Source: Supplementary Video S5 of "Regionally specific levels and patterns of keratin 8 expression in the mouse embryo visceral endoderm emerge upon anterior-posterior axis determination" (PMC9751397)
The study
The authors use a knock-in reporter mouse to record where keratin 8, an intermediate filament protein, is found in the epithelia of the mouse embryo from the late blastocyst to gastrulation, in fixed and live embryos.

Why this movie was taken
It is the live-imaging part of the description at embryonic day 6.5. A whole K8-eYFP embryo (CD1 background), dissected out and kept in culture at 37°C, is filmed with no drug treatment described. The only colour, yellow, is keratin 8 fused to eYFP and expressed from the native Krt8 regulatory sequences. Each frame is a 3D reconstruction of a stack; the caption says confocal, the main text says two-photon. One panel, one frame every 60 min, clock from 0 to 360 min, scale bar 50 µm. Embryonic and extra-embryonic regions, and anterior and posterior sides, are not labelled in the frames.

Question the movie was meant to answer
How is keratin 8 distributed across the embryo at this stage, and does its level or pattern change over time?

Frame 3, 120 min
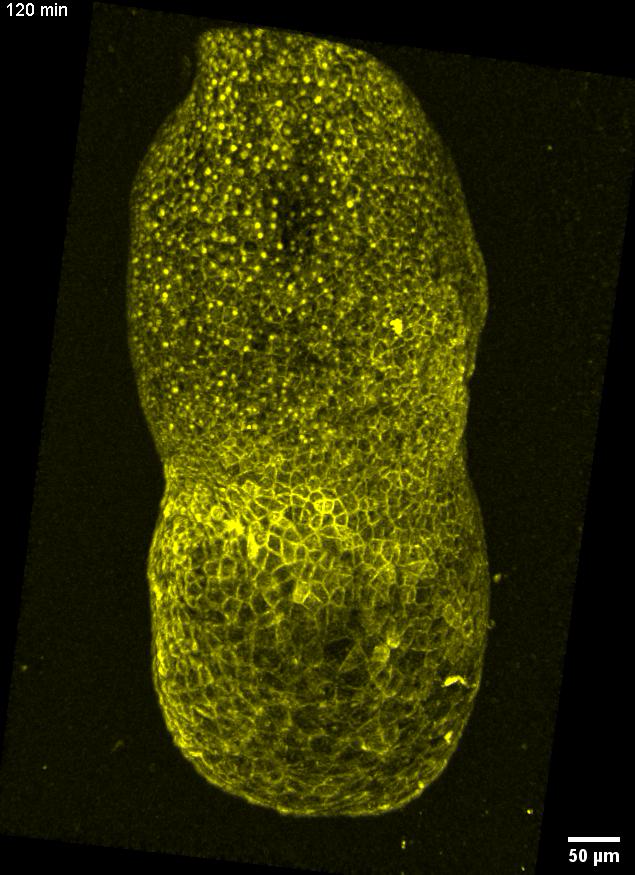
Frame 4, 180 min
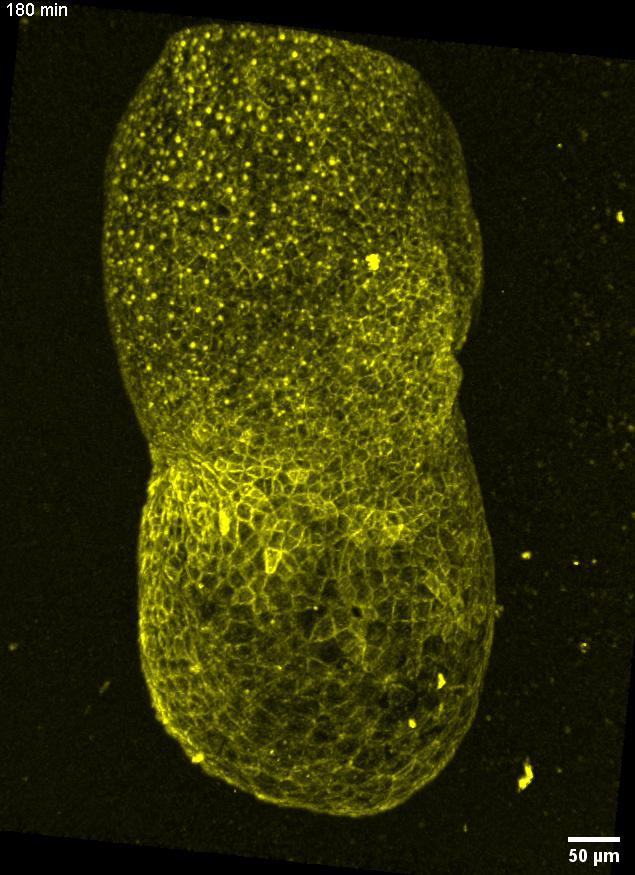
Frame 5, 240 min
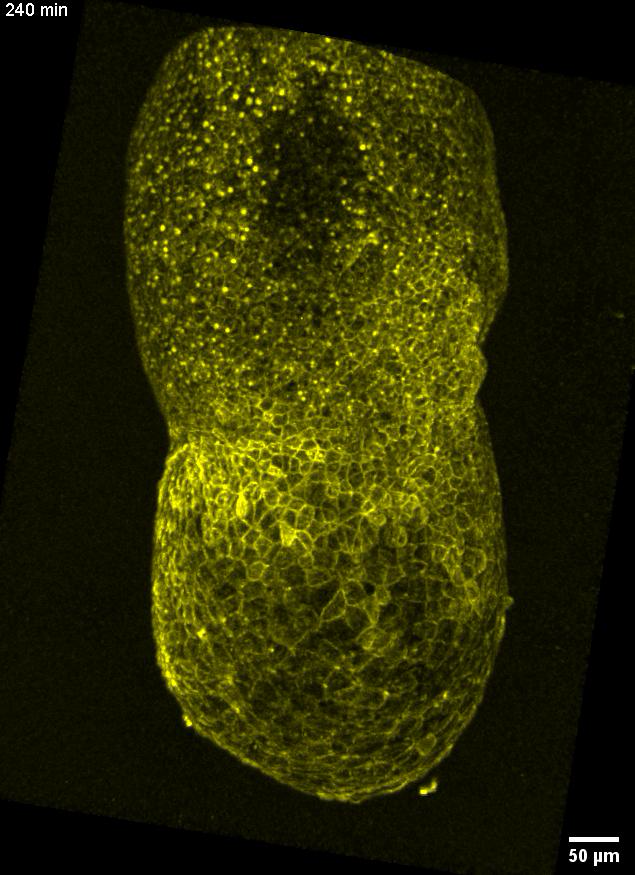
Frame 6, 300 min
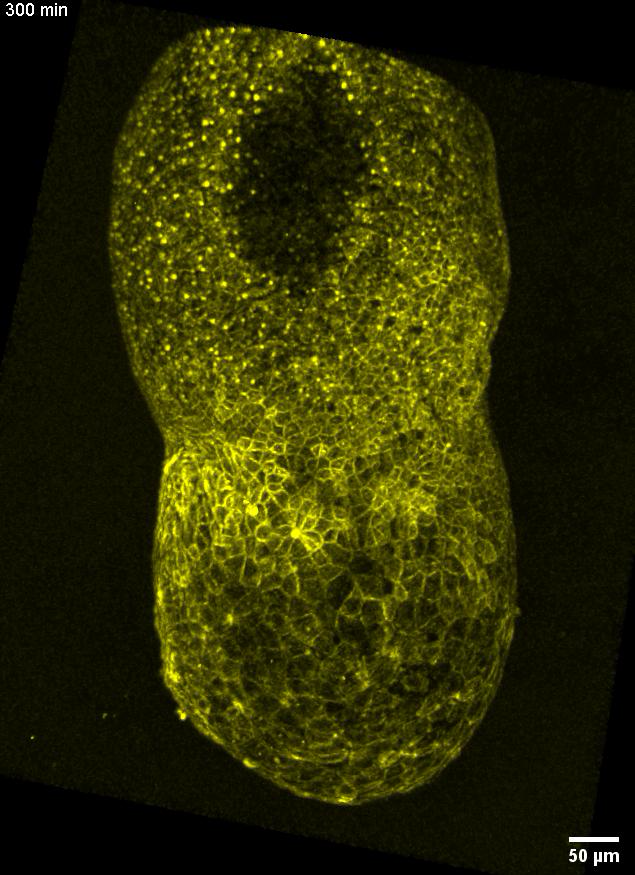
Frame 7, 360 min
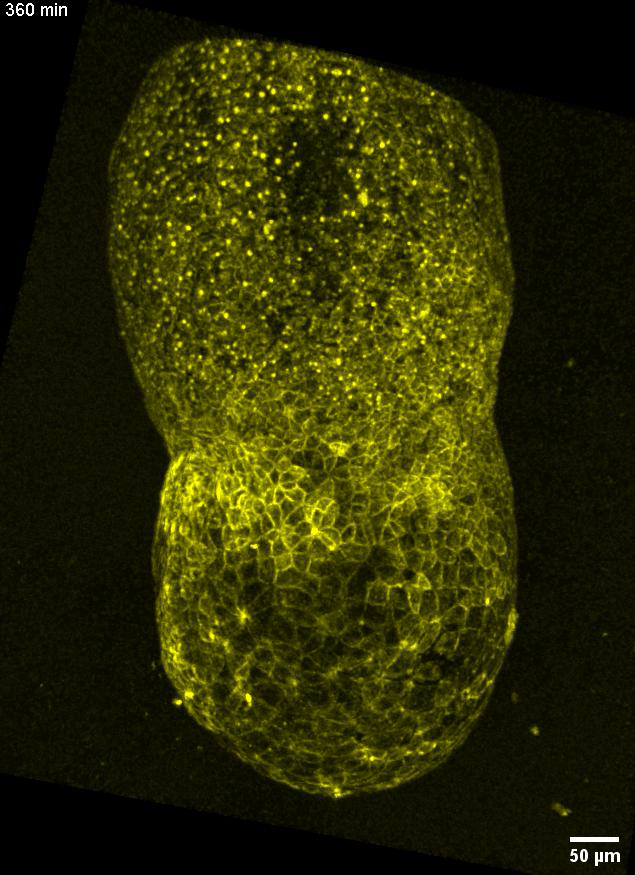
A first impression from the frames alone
A keratin-8-rich cell shrinks to a dense body at the centre of a rosette. Seen: a filled, roughly triangular cell at 240 min is replaced at 300 min by a compact body with neighbours converging on it like petals. At 360 min the petals remain and the body is smaller. Known: epithelia close over dying or delaminating cells by neighbour convergence, and rosettes in migrating visceral endoderm have been attributed to neighbour exchange. Inference: this rosette may form around a cell being eliminated or ingressing, with keratin compacting as its volume falls. One frame per hour and no nuclear marker leave mitosis or deep apical constriction possible.

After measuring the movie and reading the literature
A keratin-rich cell collapses; neighbours form a rosette
In one living mouse embryo, one outer-layer cell rich in keratin 8 is replaced within about an hour by a small dense lump while the cells around it draw in like petals; this could be a cell being squeezed out of the sheet, but the movie cannot show whether it dies, leaves or only narrows its top.

What decides the interpretation cannot be tested here: there is no nuclear, membrane or death marker, no optical section, and one frame per hour. The claim concerns one cell in one embryo.

The visceral endoderm is the single-cell-thick outer layer of the mouse egg cylinder. In this E6.5 keratin-8 reporter embryo a few cells just below the embryonic/extra-embryonic border are brighter than the rest. One, a filled wedge at 180 and 240 min, is replaced at 300 min by a dense round body about 9 µm across, ringed by petal-shaped cells; at 360 min the petals remain and the body is smaller.

The observation holds. The motion of the surrounding tissue carries the wedge to the body within tracking error, so they are very probably the same cell. A radial-line detector ranks this site first in the embryonic half in both late frames. Between 240 and 300 min neighbouring patches move inward about 3 µm beyond general deformation, more than at any of 118 control centres.

Several measurements weaken the simple story. Lines already met at the wedge's lower tip at 180 min, the second-best site of that frame. The cell's bright area was smaller at 120 than at 180 min, so it did not shrink steadily. Neighbours move slightly outward between 300 and 360 min, and the body is still there in the last frame, so completed removal was not seen. Brightness is clipped, so keratin amount is unmeasured.

Elimination remains my leading explanation (about 55%). The second keratin-rich cell becomes a lumpy body with granules at 300 min and is perhaps a speck at 360 min, but without a rosette: 1 of 2. A constricted but surviving cell, or an intercalation rosette, is the main rival (about 25%). Mitosis is unlikely because the body stays single and shrinks.

The sequence recurs in 0 of 4 other movies opened, of which two are live; Video 6 has suggestive bright bodies only.

The paper mentions rosettes only at E5.5. Fig S2B, the printed version of this movie, ends at the frame before the rosette, labelled 300 min where the movie says 240. Trichas et al. filmed five visceral endoderm rosettes forming, all by intercalation, with no death or division behind them. One later rosette around a collapsing cell is what is left as new. Neighbour closure around departing cells is known elsewhere (abstract), so I score it as a new case of a known kind.

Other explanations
1) Deep apical constriction, or an intercalation rosette with keratin piled at its centre, the cell surviving: about 25%. For: all five rosettes whose formation Trichas et al. filmed came from intercalation; lines already met at the wedge tip at 180 min; convergence stops after 300 min while the body persists. Against: the centre is a roughly 9 µm dense body that replaces a tracked cell; fixed-embryo junctions inspected lack one.
2) Mitosis: about 8%. For: hourly sampling; diffuse keratin signal rises in mitosis in K8-YFP blastocysts. Against: body smaller than its neighbours, still single and smaller an hour later, no daughter pair visible. No nuclear marker.
3) A cell emerging into the sheet: about 4%. Against: the central body shrinks instead of widening.
4) Debris, rendering or focus artefact: about 8%. For: debris adheres to this embryo and changes from frame to frame. Against: the body moves with the tissue and neighbours converge on it.
Culture or light damage could be the cause under the best explanation: bright foci increase distally at 300-360 min (by eye); embryo health is not shown.

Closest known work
Nearest, PMC3274502 (Trichas 2012; passages opened): same epithelium, multi-cellular rosettes, and apoptosis drawing neighbours to a point is explicitly considered. Differs: AVE-migration stage; five of five rosettes filmed forming arose by intercalation, and no apoptosis or division was seen to cause one. What is left as new: one rosette, about a day later, forming around a collapsing keratin-rich cell.
PMC4355630 (K8-YFP mouse; passages opened): same reporter, keratin in dividing trophectoderm; no extrusion or rosette passage returned.
PMC6553843 (visceral endoderm divisions; searched within): no relevant passage.
PMC5520696 (Drosophila polar cells; abstract only, not opened): neighbours envelop and extrude an apoptotic cell, the known general kind.
PMC9751397 (source; opened).

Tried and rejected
A first radial detector failed its positive control (synthetic star -0.004); its rankings were discarded and the detector rebuilt. In fixed Videos 7 and 8 the rebuilt detector scored up to 0.61, as high as the event, so a star score alone does not identify it; the dense centre and its history do. Low-threshold areas merged the body with its spokes and were not used. Integrated keratin was rejected because of clipping. The round cell at 0 min was considered as ancestor and doubted on position. A second, fainter starburst (300-360 min, distal left; score 0.48 at 300 min, second in that frame) could not be traced to a cell.

